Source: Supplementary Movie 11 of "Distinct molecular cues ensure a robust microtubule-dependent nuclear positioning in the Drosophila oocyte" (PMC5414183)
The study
The authors culture dissected Drosophila egg chambers in a micro chamber, film the oocyte nucleus in 3D around stages 6 to 7 of oogenesis, when it changes position, and use laser ablation and genetics to ask what moves it.

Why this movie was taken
It is one example from a set of recordings used to describe how the nucleus travels; no knockdown, drug or ablation is mentioned for it. Fs(2)Ket-GFP (green, a tagged beta-importin) marks nuclear envelopes; PH-PLCdelta1-RFP (red, binds PIP2) marks plasma membranes. Single panel. The set was filmed by spinning disc confocal, typically 40 optical sections every 15 min for up to 10 h; how the sections are displayed in this file is not stated. The printed clock runs from 0.00 to 4.75 hrs. Scale bar 10 µm. The orientation of the egg chamber is not labelled.

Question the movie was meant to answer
Does the oocyte nucleus change position over time, and if so, what path does it take relative to the oocyte plasma membranes?

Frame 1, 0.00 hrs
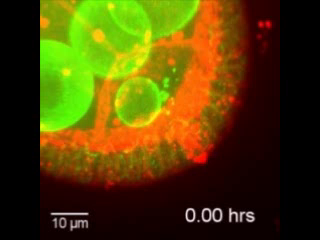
This is the posterior part of a Drosophila egg chamber: germline cells enclosed by a follicular epithelium. The large nuclei, ringed by Ket-GFP at their envelopes, belong to polyploid nurse cells, which supply the oocyte through ring canals. The oocyte is the wedge-shaped cell between them and the follicle cells, outlined by the PIP2 reporter; its nucleus is smaller, about 13 µm across. Its anterior is thus probably the nurse-cell face, and its posterior the curved end of the chamber.

Around stages 6 to 7, the oocyte nucleus is known to leave the posterior and settle against the anterior membrane and lateral cortex. There, Gurken signalling from beside it specifies the overlying follicle cells as dorsal (PMC6433291). Earlier work showed that the move needs microtubules, with centrosomes behind the nucleus implicated in pushing it. This untreated recording tests which route one nucleus takes.

At the start, the nucleus is round and already off-centre, overlapping the posterior-lateral membrane signal while leaving a narrow cytoplasmic gap to the nurse-cell boundary. If sections are projected, overlap need not mean contact. Ket-GFP clusters also lie on its posterior-facing side. They are probably importin-rich material or annulate lamellae, the pore-bearing membranes stored in oocytes (PMC4967450); in a companion recording with labelled centrosomes, large Ket-GFP bodies lie apart from them, so the clusters should not be read as centrosomes. Whether the nucleus is already migrating cannot be judged from one frame.

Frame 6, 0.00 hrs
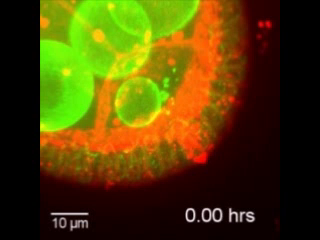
The oocyte has not visibly changed, and the clock still reads 0.00 hrs, so this is the same recorded moment held on screen. The stillness therefore does not show that the nucleus is anchored or paused. The nucleus keeps its round outline, its place against the posterior-lateral membrane signal, and the Ket-GFP clusters on its posterior-facing side.

The same view does help settle how to read position. Nurse-cell nuclear envelopes overlap one another and cross the PIP2-marked cell boundary, which intact nuclei in separate cells could not do in one thin section, so several depths are probably projected together. The nucleus's overlap with the lateral membrane is thus only possible contact, whereas the gap of roughly 1–2 µm to the nurse-cell face is better evidence of real separation. Migration can be judged only once the clock advances, by measuring against the oocyte's own membranes.

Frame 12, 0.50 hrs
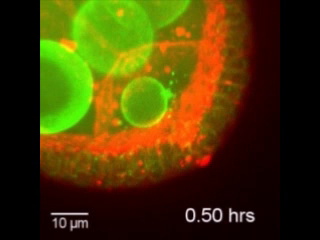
The oocyte nucleus drifts about 1.6 µm away from the lateral nurse-cell boundary over this half hour, mostly within the first 15 minutes. That boundary meanwhile recedes by roughly half a micron the other way, while the anterior junction, nurse-cell nuclei and follicular epithelium each move by less than 1 µm, and not together. This is therefore mostly displacement inside the oocyte, widening the gap by about 2 µm. It is the reverse of approaching the near anterior side, and one drift of this size defines no route; jostling by cytoplasm and microtubules could produce it.

The Ket-GFP material keeps its place beside the nucleus. By 0.50 hrs its largest part is a compact cluster against the envelope, with fewer loose bodies nearby; they may have merged, or left the imaged depth. Something probably holds this material at the envelope, but without a centrosome marker it does not show a microtubule-organising site. If centrosomes there are pushing, the force has produced no distinct dent in the nearly round envelope.

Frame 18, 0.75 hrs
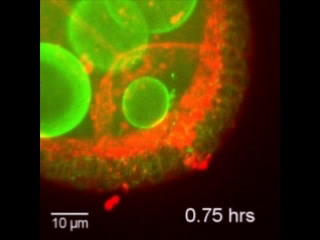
The oocyte nucleus is still not migrating measurably. Its centre shifts only about half a micron away from the lateral nurse-cell boundary, and its distance to the anterior membrane is essentially unchanged. The nurse-cell nuclei around it move more, around a micron and in different directions, so the germline is rearranging or settling rather than shifting as one block. The oocyte nucleus keeps its place despite this, which is consistent with microtubule support or simple crowding; the movie cannot separate them.

The Ket-GFP cluster has shrunk from a protruding clump to a thinner patch on the posterior-facing envelope, with one isolated body remaining nearby. That weakens my suggestion that loose bodies were merging; dispersal, rotation or a change in depth fits better. Its side of the nucleus has not changed, though, so whatever holds it there appears stable. The round envelope still shows no dent, so any centrosome pushing is probably weak, balanced, or not deforming it visibly.

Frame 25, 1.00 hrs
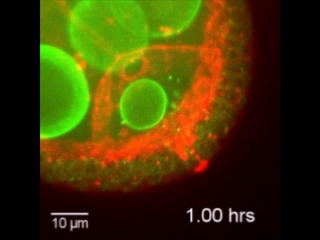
The oocyte nucleus still has no directed route. It moves back by about 0.9 µm toward the lateral nurse-cell boundary, which hardly shifts, so part of the earlier widening of that gap is undone. Part of the anterior membrane moves the same way as the nucleus, so any approach to it is within about half a micron. The envelope no longer overlaps the posterior-lateral PIP2 signal clearly, but that signal has dimmed since the start, so this says little about whether the nucleus was attached there.

The Ket-GFP patch has broken up into several small bodies scattered 1–3 µm from the posterior-facing envelope, and a small knob now sits on the nucleus's other side, toward the lateral nurse-cell corner. This weakens my suggestion that the material is stably held at one site; nuclear rotation or remodelling of importin-rich membranes is possible.

Between the nucleus and the anterior nurse-cell corner, PIP2-rich membrane now outlines a ring about 6 µm across, seen only partially before. It could be a ring canal coming into view, or a membrane fold.

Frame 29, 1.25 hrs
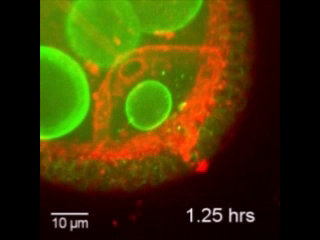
The oocyte nucleus again moves away from the lateral nurse-cell boundary within its own cell, now by about 1.5 µm in a single interval, so it is not heading for the near anterior side. Its centre travels toward the posterior follicle-cell side, while that boundary hardly moves, so the gap roughly doubles, from about 2 to 4 µm. Its distance to the anterior membrane barely changes. This repeats, more strongly, the drift of the first half hour, which was then partly undone, so it could still be a backward fluctuation rather than the start of a route.

The small Ket-GFP knob keeps its angular position on the envelope, now nearly flush with it, which argues against in-plane rotation as the reason the other bodies scattered. Those bodies remain mainly on the posterior-facing side, with a brighter clump now against the PIP2-rich cortex. If they mark centrosomes, the nucleus moved toward them, opposite to the expected push, so that force was probably outweighed by another, or the bodies are not a reliable marker.

The PIP2 ring persists beside the nurse-cell boundary, making a ring canal more plausible.

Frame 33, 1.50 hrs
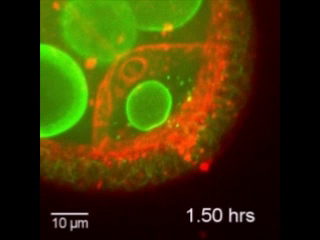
The oocyte nucleus holds the position it reached at 1.25 hrs, so the posterior step is neither reversed nor extended. The nurse-cell side moves instead: its nuclei shift by up to about 1 µm away from the oocyte, and one nurse-cell boundary retreats by roughly 0.7 µm, slightly widening that gap, while the other bulges locally toward the nucleus. The chamber's curvature suggests a correction: both boundaries are probably parts of one anterior face meeting at the corner, so the one I called lateral is likely anterior too.

The envelope is now flattened on its posterior-facing side, with a brighter Ket-GFP rim there. This is the first sign that something may be pressing on it; centrosomal microtubules or the adjacent cortex could do so, and the nucleus is not yet moving anteriorly. The nearby Ket-GFP clump has become smaller scattered bodies, and the knob is fainter, so these bodies still mark no fixed pushing site.

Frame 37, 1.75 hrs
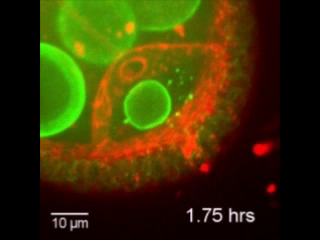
The oocyte nucleus recovers a little of its posterior step, moving about 0.4 µm toward the nurse-cell face. The inner nurse-cell membrane and the PIP2 ring barely move, so its gap to that anterior membrane narrows from about 4 to 3.5 µm. The large neighbouring nurse-cell nucleus shifts the opposite way, so this is unlikely to be simple chamber drift. One such step is still within the earlier jostling and does not establish a route.

The posterior-facing side of the envelope stays somewhat flattened, although its bright Ket-GFP rim has evened out. A flattened rear with slight forward movement fits pushing from behind, but relief from crowding against the cortex, or rotation, would look similar.

The Ket-GFP bodies remain as separate puncta, mostly between the nucleus and the posterior-lateral cortex. The small knob is distinct again at nearly the same envelope position, so its earlier fading was probably a change in depth or content, not loss, and large in-plane rotation remains unlikely.

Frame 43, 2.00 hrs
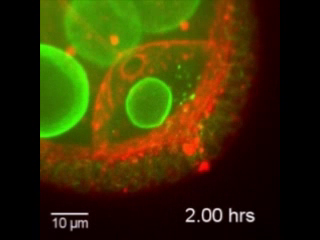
The oocyte nucleus makes no net progress toward the nurse-cell face. Its centre shifts by about 0.6 µm, but the anterior membrane and the PIP2 ring shift similarly, so the anterior gap stays nearly constant. The small advance at 1.75 hrs has therefore neither continued nor reversed. The nearest nurse-cell nucleus moves about 1 µm toward the oocyte without displacing the oocyte nucleus away from that boundary, so crowding there is not visibly driving it.

The envelope has changed shape: it is slightly elongated, and its flat facet now lies more toward the side where the Ket-GFP puncta have gathered, between nucleus and cortex. A bright Ket-GFP rim marks one end of the facet. A shifting facet suggests a local load that changes direction, probably from microtubules or nearby cortex, rather than a permanently misshapen nucleus; rotation could also contribute.

The knob is no longer visible, with one small punctum a few micrometres away; detachment or a change in depth is possible, and its value as a rotation marker is lost.

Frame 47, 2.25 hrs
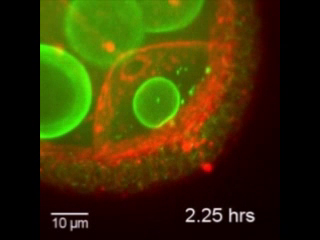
The oocyte nucleus takes another, larger step away from the nurse-cell boundary it started beside. Its centre moves about 2 µm while that boundary and the PIP2 ring follow by only about 0.5 µm, so the gap to the inner membrane widens from about 4 to 5.5 µm. Its distance to the other nurse-cell boundary barely changes, so the nucleus is sliding past that face and toward the posterior cortex, not approaching the anterior.

The flat facet on the envelope now lies parallel to the PIP2-rich cortex, with a bright Ket-GFP rim overlapping that signal. This favours pressing against the cortex, or against material trapped there, though projection leaves contact uncertain. The Ket-GFP puncta, redistributed between nucleus and cortex, again lie largely ahead of the movement, which argues against their marking a dominant push from behind.

A Ket-GFP spot now overlies the nuclear interior; it may be a cytoplasmic body above or below, or an envelope fold.

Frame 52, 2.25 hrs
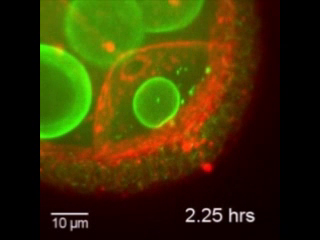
The oocyte has not visibly changed, and the clock still reads 2.25 hrs, so this is the same recorded moment held on screen. It cannot show whether the nucleus has stopped against the posterior cortex or is still sliding along it.

The held view does sharpen one point about force. The flat facet of the envelope, about 5 µm long, faces the PIP2-rich cortex, but most Ket-GFP puncta lie to one side of it, strung along the cortex toward the lateral corner; only one small spot sits at the facet, overlapping the PIP2 signal. If the facet marks where the nucleus is loaded, most of these bodies are not at the load. That fits cortical contact better than pushing from the puncta, although unlabelled centrosomes could still act there. The nucleus remains about 5.5 µm from one nurse-cell boundary and 9 µm from the other, so it has not reached the anterior membrane.

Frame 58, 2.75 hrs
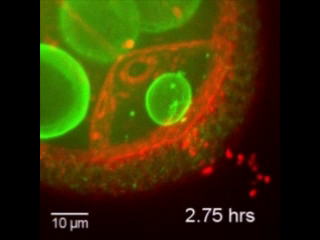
The oocyte nucleus is now travelling along the posterior-lateral cortex, away from the nurse-cell boundary where it began and toward the other end of the anterior face. It covers about 2.5 µm by 2.50 hrs, then about 1 µm more, while the PIP2 ring shifts by less than 1 µm, so most of this is movement within the oocyte. Its gap to the first boundary widens to roughly 9 µm, and that to the other narrows from about 9 to 7 µm. My earlier "backward" steps may therefore have begun a route along the cortex.

During the faster phase the nucleus's long flat face lies against the cortex with a bright Ket-GFP rim; it then rounds up there as it slows. Load from the cortex, probably with microtubule force moving the nucleus along it, would explain this.

Ket-GFP material now overlies the nucleus and forms a new knob on its nurse-cell side, while one punctum lies behind. Such scattered bodies still cannot identify a pushing centrosome.

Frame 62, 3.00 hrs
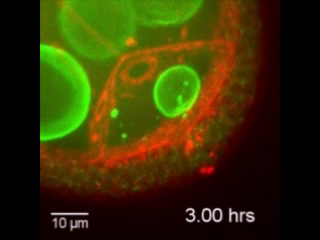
The oocyte nucleus speeds up again along the posterior-lateral cortex, covering about 3 µm in 15 minutes while the PIP2 ring shifts only about 0.5 µm. Its path runs nearly parallel to the cortex: its gap to the boundary where it began grows to roughly 10–11 µm, while that to the other nurse-cell boundary shrinks from about 7 to 5 µm. Successive steps in one direction now make a cortical route much more likely than jostling.

The cortex-facing side of the envelope keeps a bright Ket-GFP rim but is no flatter than in the slower interval before, so speed does not simply follow flattening. The flattened side also lies beside the line of travel rather than behind it, which fits cortical contact better than a dent from a rear push. Two Ket-GFP spots overlying the nucleus travel with it and shift slightly in the sense expected for rolling along the cortex, but without the former knob as a check, sliding is equally possible.

Most loose Ket-GFP bodies now lie behind or beneath the nucleus, including a larger one near the starting boundary. They were probably left behind as the nucleus moved off; with no centrosome marker, they are no evidence for a push from the rear.

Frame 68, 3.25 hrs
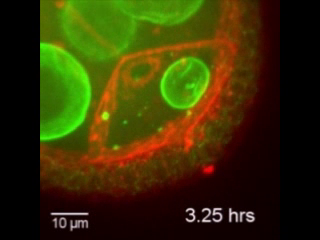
The oocyte nucleus keeps up its faster run, covering another 3 µm or so along the posterior-lateral cortex toward the far anterior corner. The PIP2 ring shifts only about half a micron, so this is movement within the oocyte. The gap to the nurse-cell membrane ahead shrinks from about 5 to 3 µm. Two similar steps in a row suggest sustained force, though this movie cannot identify its source.

The cortex-facing side of the envelope stays flattened against the PIP2 signal, and linear Ket-GFP streaks now cross the nucleus. These may be folds or grooves in the envelope seen face-on; in earlier work, microtubule-based pushing was linked to such indentations, but in a companion recording from this study the dents face away from the direction of travel only loosely, so a groove need not point along the force. Out-of-focus cytoplasmic material could look similar.

One Ket-GFP punctum lies just behind the nucleus beside the cortex. Other bodies are left far behind, and the largest now overlaps the starting boundary, so most are clearly not needed next to the nucleus for it to move.

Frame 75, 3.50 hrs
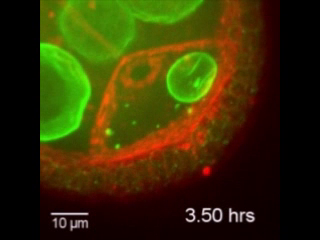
The oocyte nucleus continues along the posterior-lateral cortex into the corner where that cortex meets the anterior nurse-cell membrane. It advances another 2–2.5 µm while the PIP2 ring stays put, and its gap to the membrane ahead closes from about 3 to 2 µm. This is slightly slower than the last two steps, perhaps because space in the corner is running out, but one interval cannot show braking.

The envelope still lies flattened along the PIP2-rich cortex. The Ket-GFP streak is now straighter and about 5 µm long, pointing roughly along the path, and it travels with the nucleus as does the bright patch near the cortex. That favours envelope folds over unrelated cytoplasmic material. However, the large nurse-cell nucleus across the starting boundary also becomes faceted, so deformation alone does not prove a migratory push.

The trailing punctum, if the same one, moved only about 0.6 µm and fell behind, arguing against tight towing or pushing by direct contact. Another body now lies behind the nucleus.

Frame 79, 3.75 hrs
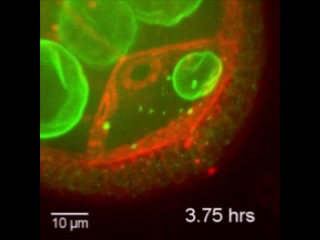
The oocyte nucleus is slowing as it wedges into the corner between the anterior membrane and the lateral cortex. It advances about 1.5 µm, against roughly 3, 3 and 2–2.5 µm in the preceding intervals, while the PIP2 ring barely moves. The gap to the nurse-cell membrane stays near 2 µm, so the remaining movement is mostly toward the lateral cortex, where the flattened envelope now overlaps PIP2 signal more. Crowding there probably resists further travel, though weaker driving force would look similar.

The bright Ket-GFP patch over the nucleus lags about 2 µm behind it, weakening my reading of it as an envelope fold; rolling or an overlying cytoplasmic body fits better. The longer streak is now fainter and curved, and a nurse-cell nucleus has a prominent streak too, so such features are not specific to migration.

The punctum beside the cortex stays put as the nucleus leaves it, while another now touches the trailing envelope. No single body has consistently accompanied the movement.

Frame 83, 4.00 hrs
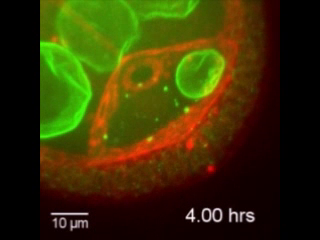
The oocyte nucleus is settling into the anterolateral corner, and its migration is nearly over. It advances only about 0.9 µm, less than in any interval since the cortical run began, while the PIP2 ring shifts by about 0.4 µm. The gap to the anterior membrane remains just over 1 µm, so the 2 µm I gave at 3.75 hrs was probably slightly high. Confinement between membrane and cortex would explain the slowing, though one short step cannot prove anchoring.

The cortex-facing envelope stays flattened, with a broader bright Ket-GFP patch there. The nurse-cell nuclei become more angular and folded too, one pointing toward the oocyte boundary, so general crowding or altered nuclear tension could contribute.

The punctum that touched the trailing envelope is gone from that site; the nearest candidate lies about 3 µm away. Other Ket-GFP bodies are now rearranged over several micrometres, some beside the ring, suggesting cytoplasmic stirring or transport while the nucleus barely moves. Their identities cannot be followed across 15 minutes, but stable coupling to the nucleus now looks unlikely.

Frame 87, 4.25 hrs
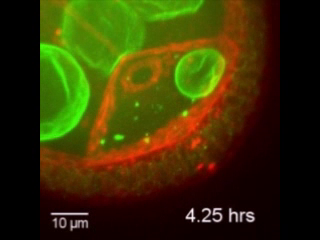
The oocyte nucleus has stopped in the anterolateral corner. Its centre shifts by no more than about 0.2 µm, as little as the PIP2 ring, and it stays about 1 µm from the anterior membrane. The hooked Ket-GFP streak over it also keeps its position and orientation, so large in-plane rotation is unlikely too. Confinement by membrane and cortex, or balanced microtubule forces, could hold it; one still interval cannot prove anchoring.

The surroundings are not still. The nurse-cell nucleus that pointed toward the oocyte boundary has rounded up, while its neighbour shifts by nearly 2 µm and flattens against the anterior corner. Their deformation is therefore reversible and local, and the oocyte nucleus is not carried along.

The Ket-GFP bodies in the central cytoplasm rearrange, and an elongated one about 2.5 µm long appears near the vacated end of the oocyte, by fusion or from another depth. Two bodies beside the cortex move 1 µm or less, so cytoplasmic mobility is probably lower there.

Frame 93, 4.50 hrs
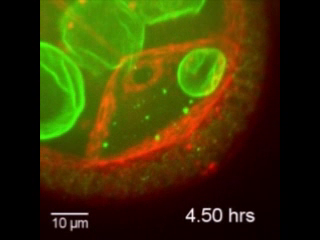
The oocyte nucleus remains lodged in the anterolateral corner and settles slightly further into it. The whole nucleus shifts by about 0.6 µm, its corner-facing edge by nearly as much as its trailing edge, while the adjacent cortex and the PIP2 ring move by about 0.2 µm or less. Its length along the path hardly changes, so this is a small shift, not compaction. Its anterior-facing envelope now looks flatter, alongside the existing cortical facet, as expected if membrane and cortex together confine it. The Ket-GFP streak keeps roughly its orientation, so in-plane rotation is still small.

The nearest large nurse-cell nucleus retreats about 1.3 µm from the oocyte and gains several envelope folds, without drawing the oocyte nucleus along. Faint envelope strands from another nurse-cell nucleus now overlap the anterior corner and the ring. Projection of different depths probably explains this; entry into the oocyte is not shown.

The elongated Ket-GFP body is gone from the vacated end, through breakup, transport or a depth change. Central bodies have rearranged again, whereas the cortical one nearest the nucleus shifts under 1 µm, supporting lower mobility there.

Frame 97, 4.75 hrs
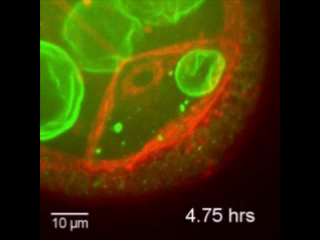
The oocyte nucleus stays in the anterolateral corner. It drifts back by about 0.4 µm as a whole, and the adjacent lateral cortex drifts with it, so relative to its own corner it has hardly moved. The Ket-GFP streak keeps its orientation. Its net displacement since 2.25 hrs is about 14 µm, so this nucleus travelled along the posterior-lateral cortex to the anterior corner; what drove it remains untested here.

The vacated end changes more: the PIP2-rich cortex kinks outward by about 2 µm toward the follicle cells, perhaps through local pressure or follicle-cell reshaping, without shifting the nucleus. A Ket-GFP body about 2.5 µm across appears nearby, by fusion or from another depth, far from the nucleus, so it cannot be holding it by direct contact.

The nurse-cell envelope strands no longer cross the ring, consistent with overlap at different depths, and another nurse-cell envelope is now wrinkled, again without moving the oocyte nucleus.

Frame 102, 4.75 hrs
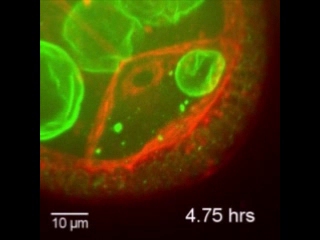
The oocyte has not visibly changed, and the clock still reads 4.75 hrs, so this is the final recorded moment held on screen. It adds no evidence that the nucleus is anchored: the support for arrest remains the half hour of small, partly reversed shifts since 4.25 hrs, and a longer recording would be needed to tell stable anchoring from a pause.

The held view shows the end state: the nucleus lies about 1 µm from the anterior membrane with its flattened side overlapping the lateral cortex. The nearest Ket-GFP bodies lie roughly 1 µm off its trailing envelope, so none visibly holds it, although unlabelled centrosomes and microtubules could. This nucleus therefore changed position by following the lateral cortex after leaving the anterior boundary it started beside. One recording cannot show whether other nuclei take this route, or whether pushing drives it.

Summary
The oocyte receives cytoplasm from its nurse cells and positions its own nucleus, which in earlier work moved on microtubules to an anterolateral site where Gurken specifies dorsal fate. Here the nucleus began off-centre, beside one arm of the nurse-cell face and overlapping the posterior-lateral cortex. By 0.50 hrs it drifted about 1.6 µm away from that arm, and by 1.00 hrs partly back. It stepped away again, toward the posterior cortex, at 1.25 and 2.25 hrs, its envelope flattening toward that cortex from 1.50 hrs. From 2.25 hrs it travelled persistently along the cortex, fastest between 2.75 and 3.25 hrs at about 3 µm per 15 min (0.2 µm/min). It slowed in the opposite anterolateral corner by 3.75–4.00 hrs and stayed there until 4.75 hrs, about 1 µm from the anterior membrane. The cortical run covered roughly 14 µm, while the PIP2-lined ring drifted only 2–3 µm and widened from about 7 to 8.5 µm, by ring-canal growth or tilting. Confinement, anchoring or balanced forces could hold the nucleus there. Ket-GFP bodies kept no stable association with the nucleus, and no motor, microtubule or centrosome was labelled.

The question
Yes, the oocyte nucleus changes position. Relative to its own membranes, it leaves one nurse-cell boundary (0.00–1.25 hrs), nears the posterior cortex (2.25 hrs), then follows that cortex into the opposite corner between lateral cortex and anterior membrane (3.75–4.75 hrs). In this nucleus the route therefore runs along the lateral membrane rather than first along the anterior membrane.

The movie answers clearly that the nucleus moves, and fairly clearly by which in-plane path. Contact and depth remain partial answers, because sections appear projected and the nucleus could slide above or below the visible membrane. Companion recordings of other chambers show a nucleus following the anterior membrane and one crossing the cytoplasm directly, so this is one of several routes. How often each is used, and what drives them, is not shown here.

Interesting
1. The envelope flattens toward the cortex from 1.50 hrs, before the persistent run, and stays flat after the nucleus stops. The flat face lies beside the path, not behind it, so it probably marks cortical contact rather than a rear push; contact may guide movement but cannot be essential, since a companion nucleus crosses the cytoplasm without it. Fairly sure of the timing, unsure of cause. Test: track nucleus–cortex distance in 3D across many chambers with microtubules and centrosomes labelled, then ablate centrosomes or perturb cortical dynein before and after contact.

2. Nurse-cell envelopes are smooth through 2.25 hrs but faceted by 3.50 and folded, like the oocyte's, by 3.75–4.75 hrs; nurse-cell nuclei fold in companion recordings too. Germline-wide loss of nuclear volume or tension, possibly from culture, could explain this, so folds need not report migratory pushing. Fairly sure of the change. Test: measure volumes and folding in freshly fixed, age-matched chambers and under osmotic shifts.

3. Compact Ket-GFP bodies about 2–3 µm across come and go in the vacated cytoplasm from 3.00 hrs, whereas the early material was clustered beside the nucleus; their number shows no clear trend. They may be annulate lamellae or importin condensates; in a companion recording such large bodies lie apart from labelled centrosomes. Low confidence in identity, and depth changes could mimic growth. Test: nucleoporin co-labelling, faster 3D imaging, photobleaching and electron microscopy.

